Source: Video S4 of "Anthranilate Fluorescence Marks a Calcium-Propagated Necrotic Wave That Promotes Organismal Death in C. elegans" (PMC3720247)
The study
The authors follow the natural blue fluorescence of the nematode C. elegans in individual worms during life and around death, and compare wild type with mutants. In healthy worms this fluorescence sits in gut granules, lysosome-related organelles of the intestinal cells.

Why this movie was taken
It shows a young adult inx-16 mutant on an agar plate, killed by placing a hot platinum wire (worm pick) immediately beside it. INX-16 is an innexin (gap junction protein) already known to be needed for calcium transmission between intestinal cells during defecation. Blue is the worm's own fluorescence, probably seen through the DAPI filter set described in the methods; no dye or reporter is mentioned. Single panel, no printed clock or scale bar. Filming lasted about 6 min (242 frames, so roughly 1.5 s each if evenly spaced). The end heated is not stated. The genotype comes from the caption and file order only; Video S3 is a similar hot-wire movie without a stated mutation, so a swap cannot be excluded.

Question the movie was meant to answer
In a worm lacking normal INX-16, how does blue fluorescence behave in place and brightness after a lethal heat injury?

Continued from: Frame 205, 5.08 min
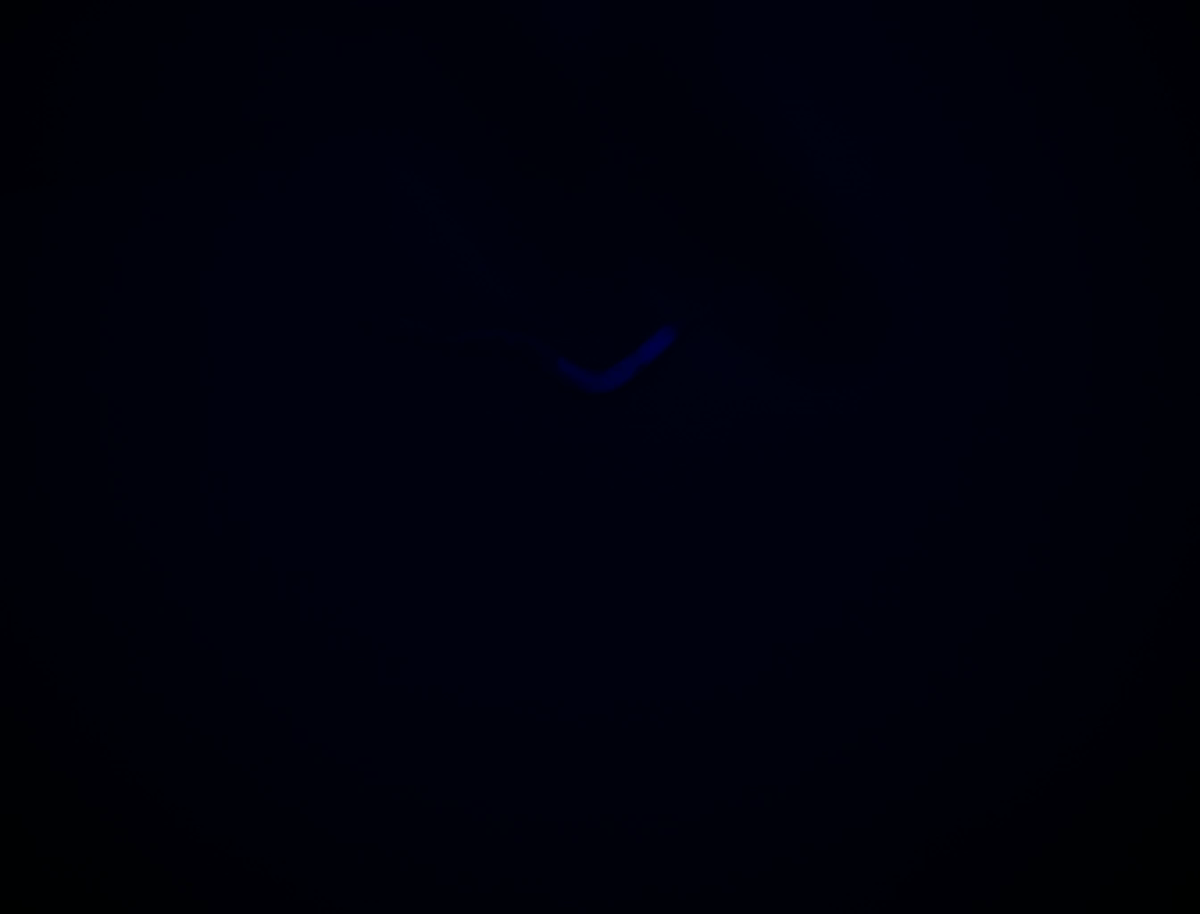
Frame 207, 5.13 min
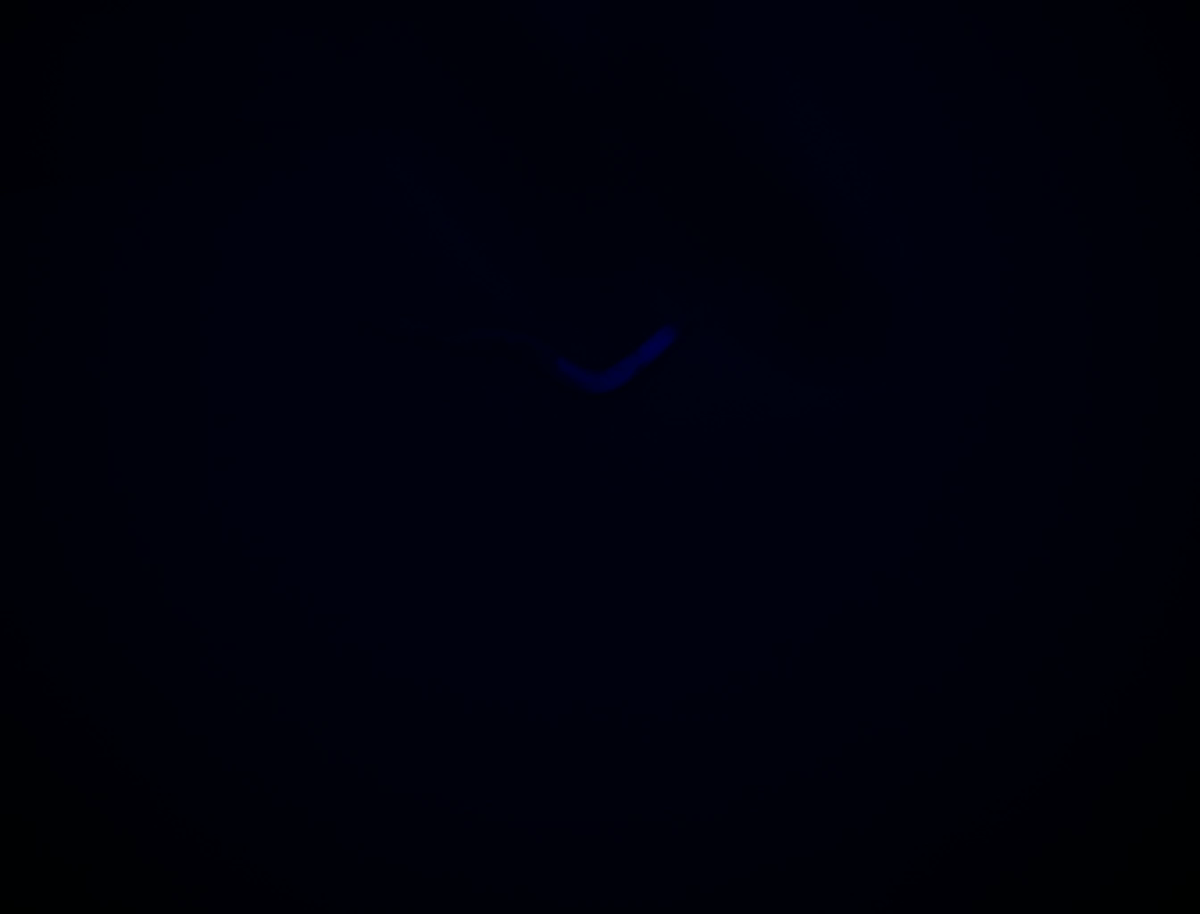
The injured gut does not visibly change over these 3 s. The first-injured cells, the narrowing next to them and the recruited cells around the bend keep their places and relative brightness, so any remaining granule failure or leakage is too slow to see here.

The body beyond the recruited cells is more informative. It shows as a very faint glowing line while the agar is dim and turns dark against the agar during a brief brightening, then glows faintly again. That reversal comes from the background, not from cells switching on and off. Earlier notes that called this stretch unlit therefore overstated it: some weak signal is probably there. It could be the baseline fluorescence of intact granules, a trace of leaked fluorophore or early granule failure, though light scattered by the body edge would look similar. The sharp step down from the recruited cells remains, so strong granule failure still has not passed that point, whether because relay without INX-16 is poor or heating was limited.

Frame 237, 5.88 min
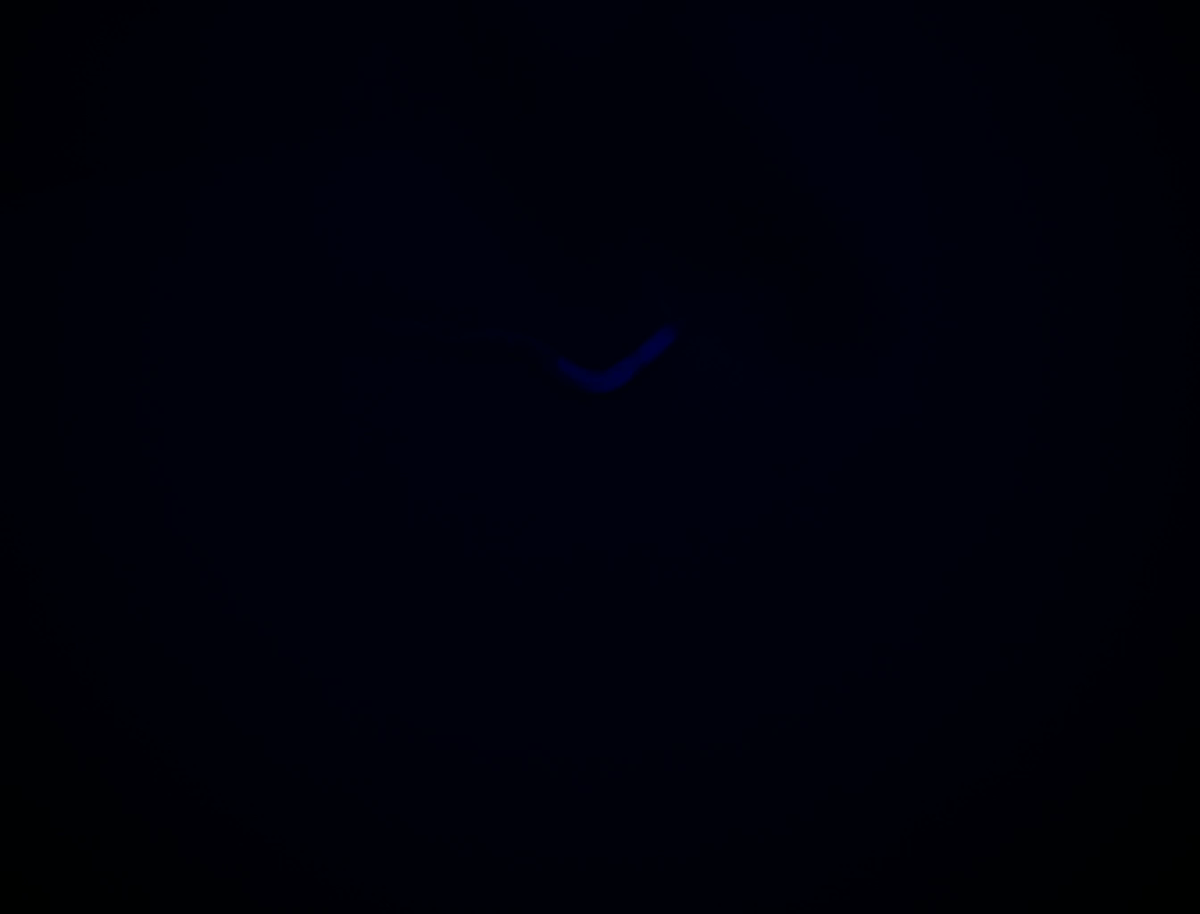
The first-injured gut cells keep losing fluorescence while the recruited cells keep gaining it, and in this interval the recruited gut nearest the core overtakes it. Over these 45 s the core fades by about a tenth and the recruited cells brighten by roughly an eighth to a sixth, including the part past the bend. As before, the total gain exceeds the core's loss, so redistribution of fluorophore is probably not the whole explanation and granules are probably still failing in the recruited cells. The core's fading could be leakage, bleaching or both.

The narrowing between the two stretches persists although their brightness has evened out, which supports a structural feature there. The far edge also stays put, and the body beyond it shows only the very faint line noted earlier, so no strong granule failure has crossed into that gut after nearly 6 min. The posture remains fixed.

The mutant thus shows early, limited spread followed by a lasting stall at the edge, with slow change continuing behind it. Weak relay without INX-16 would fit, but only a comparably heated wild-type worm could separate that from a limited heated zone.

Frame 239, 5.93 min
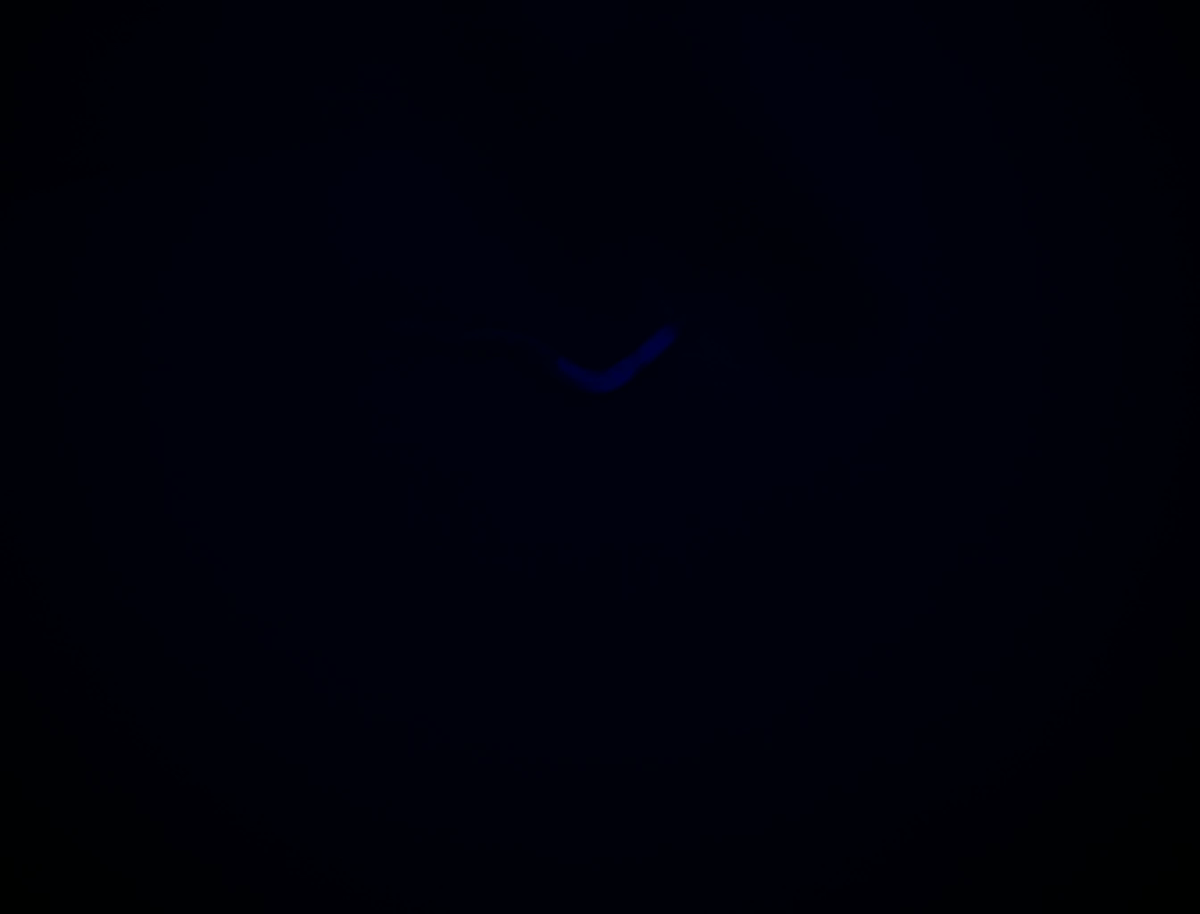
The injured gut does not visibly change over these 3 s. The first-injured cells and the recruited cells around the bend stay nearly equal in brightness, the narrowing between them keeps its place, and the far edge does not advance. Only the faint line of body beyond that edge varies slightly, no more than the background flicker, so it gives no evidence of new granule failure there.

The opposite trends of the two stretches, too slow to show here, need not mean that the core is leaking. Fluorophore released into ruptured cells may bleach at a different rate from fluorophore still inside acidic granules, so faster bleaching in the core, without leakage, could also explain its fading.

As filming nears its end, bright fluorescence remains confined to one part of the gut. Poor relay without INX-16 would fit, but limited heating is not excluded.

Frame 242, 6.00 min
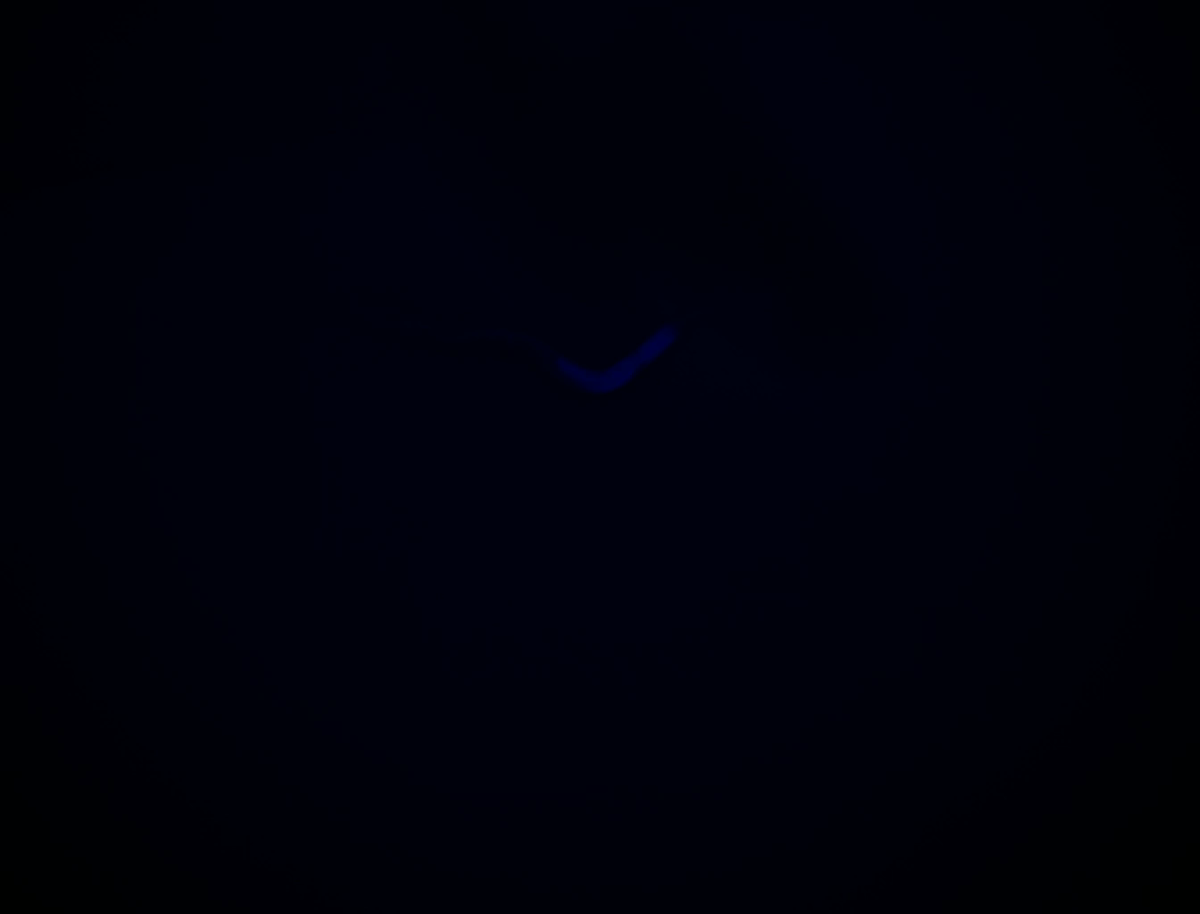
The injured gut does not visibly change over these last 4 s. The two bright stretches stay nearly equal, with the recruited gut beside the core slightly the brighter, the narrowing between them persists, and the gut beyond the far edge shows only its very faint line, so no new granule failure is detectable there.

Over the whole 6 min, fluorescence spread about two body widths into neighbouring cells, nearly all of it in the first minute or so. Those cells then kept brightening in place, gaining more than half of their final signal after the front had stalled, while the original brightest cells fell to about a quarter. Granule failure, perhaps with some leakage, would explain the gain, and leakage or bleaching the loss.

Earlier notes called the original bright stretch "first-injured" too confidently: it was already bright when filming began, so its injury and the timing of the heat were never seen. In the study's other hot-wire movie, with no stated mutation, the glow also starts in one short stretch but fills nearly the whole gut by the end. The lasting stall here, with about a third of the body lit, fits poor relay of a death signal without INX-16. Neither calcium nor cell death was measured, and one worm each, with unknown heat doses, leaves a limited heated zone possible.

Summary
Intestinal cells of C. elegans store a blue-fluorescent anthranilate in acidic, lysosome-related granules and are coupled by innexin gap junctions. Lethal heat probably breaks the granules, releasing and unquenching the fluorophore; in the proposed cascade, calcium drives that lysis (PMC3735983). Neither step is imaged here.

At 0.00 min one short gut segment already shines beside a blunt edge, probably a gut end, so its injury was missed. A blurred dark shape beyond that edge, perhaps the wire, is already there. During the first minute or so, weak fluorescence spreads about two body widths along neighbouring gut and around the bend; by 1.42 min it forms a dim tail. The far edge then nearly stops, while the recruited cells keep brightening in place until the end, fastest from about 3.9 to 4.7 min. The original core fades throughout to about a quarter, and between 5.13 and 5.88 min the recruited gut beside it overtakes it. Gut beyond shows at most a very faint line. Granule failure, perhaps with leakage, could explain the gain, and bleaching or leakage the loss. The fixed posture suggests death or paralysis.

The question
Partly answered. In this reported inx-16 mutant, bright fluorescence begins in one segment (0.00 min), spreads weakly into adjacent gut (by 1.42 min), then stays confined to about a third of the body (2.46 to 6.00 min). Brightness evens out, the core falling and the recruited gut rising to match it, without a burst crossing the intestine. In Video S3, another hot-wire worm with no stated mutation, a similar short bright segment is followed by spread through nearly the whole gut within 6 min. The contrast fits poor relay of a death signal without INX-16, and the authors' own review states that spread between cells depends on INX-16 (PMC3735983). These movies alone cannot establish that cause: the heating is not seen, doses may differ, calcium is not measured, the genotype rests on the caption, and there is one worm of each kind.

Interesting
First, recruited gut brightens behind a nearly stationary far edge (1.42 to 6.00 min), and after about 3.9 min its total gain is roughly twice the core's loss. Redistribution alone does not easily explain that, so granules may be failing within cells whose borders retain fluorophore. Sure of the pattern, moderately sure it is not leakage alone, unsure of the cause; membrane and granule markers with calcium imaging, in evenly heated wild type and mutant, would test it.

Second, a narrowing separates core from recruited gut. It stands out at 5.08 and 6.00 min, but its width is nearly constant from about 0.7 min, so it seems to be revealed as brightness evens out rather than formed. The lit gut beside it grows slightly broader. It could be a ring border or local heat damage. Fairly sure it is real, unsure what it is; brightfield imaging with a junction marker would show.

Third, the core fades while the recruited cells gain. Fluorophore freed from granules might bleach or leak out. The agar also loses about 60% of its glow here and in Video S3, where the gut brightens, so the agar at least probably bleaches. Sure of the difference, not its cause; varying exposure would separate bleaching from leakage, and a pH-sensitive granule marker would test release.

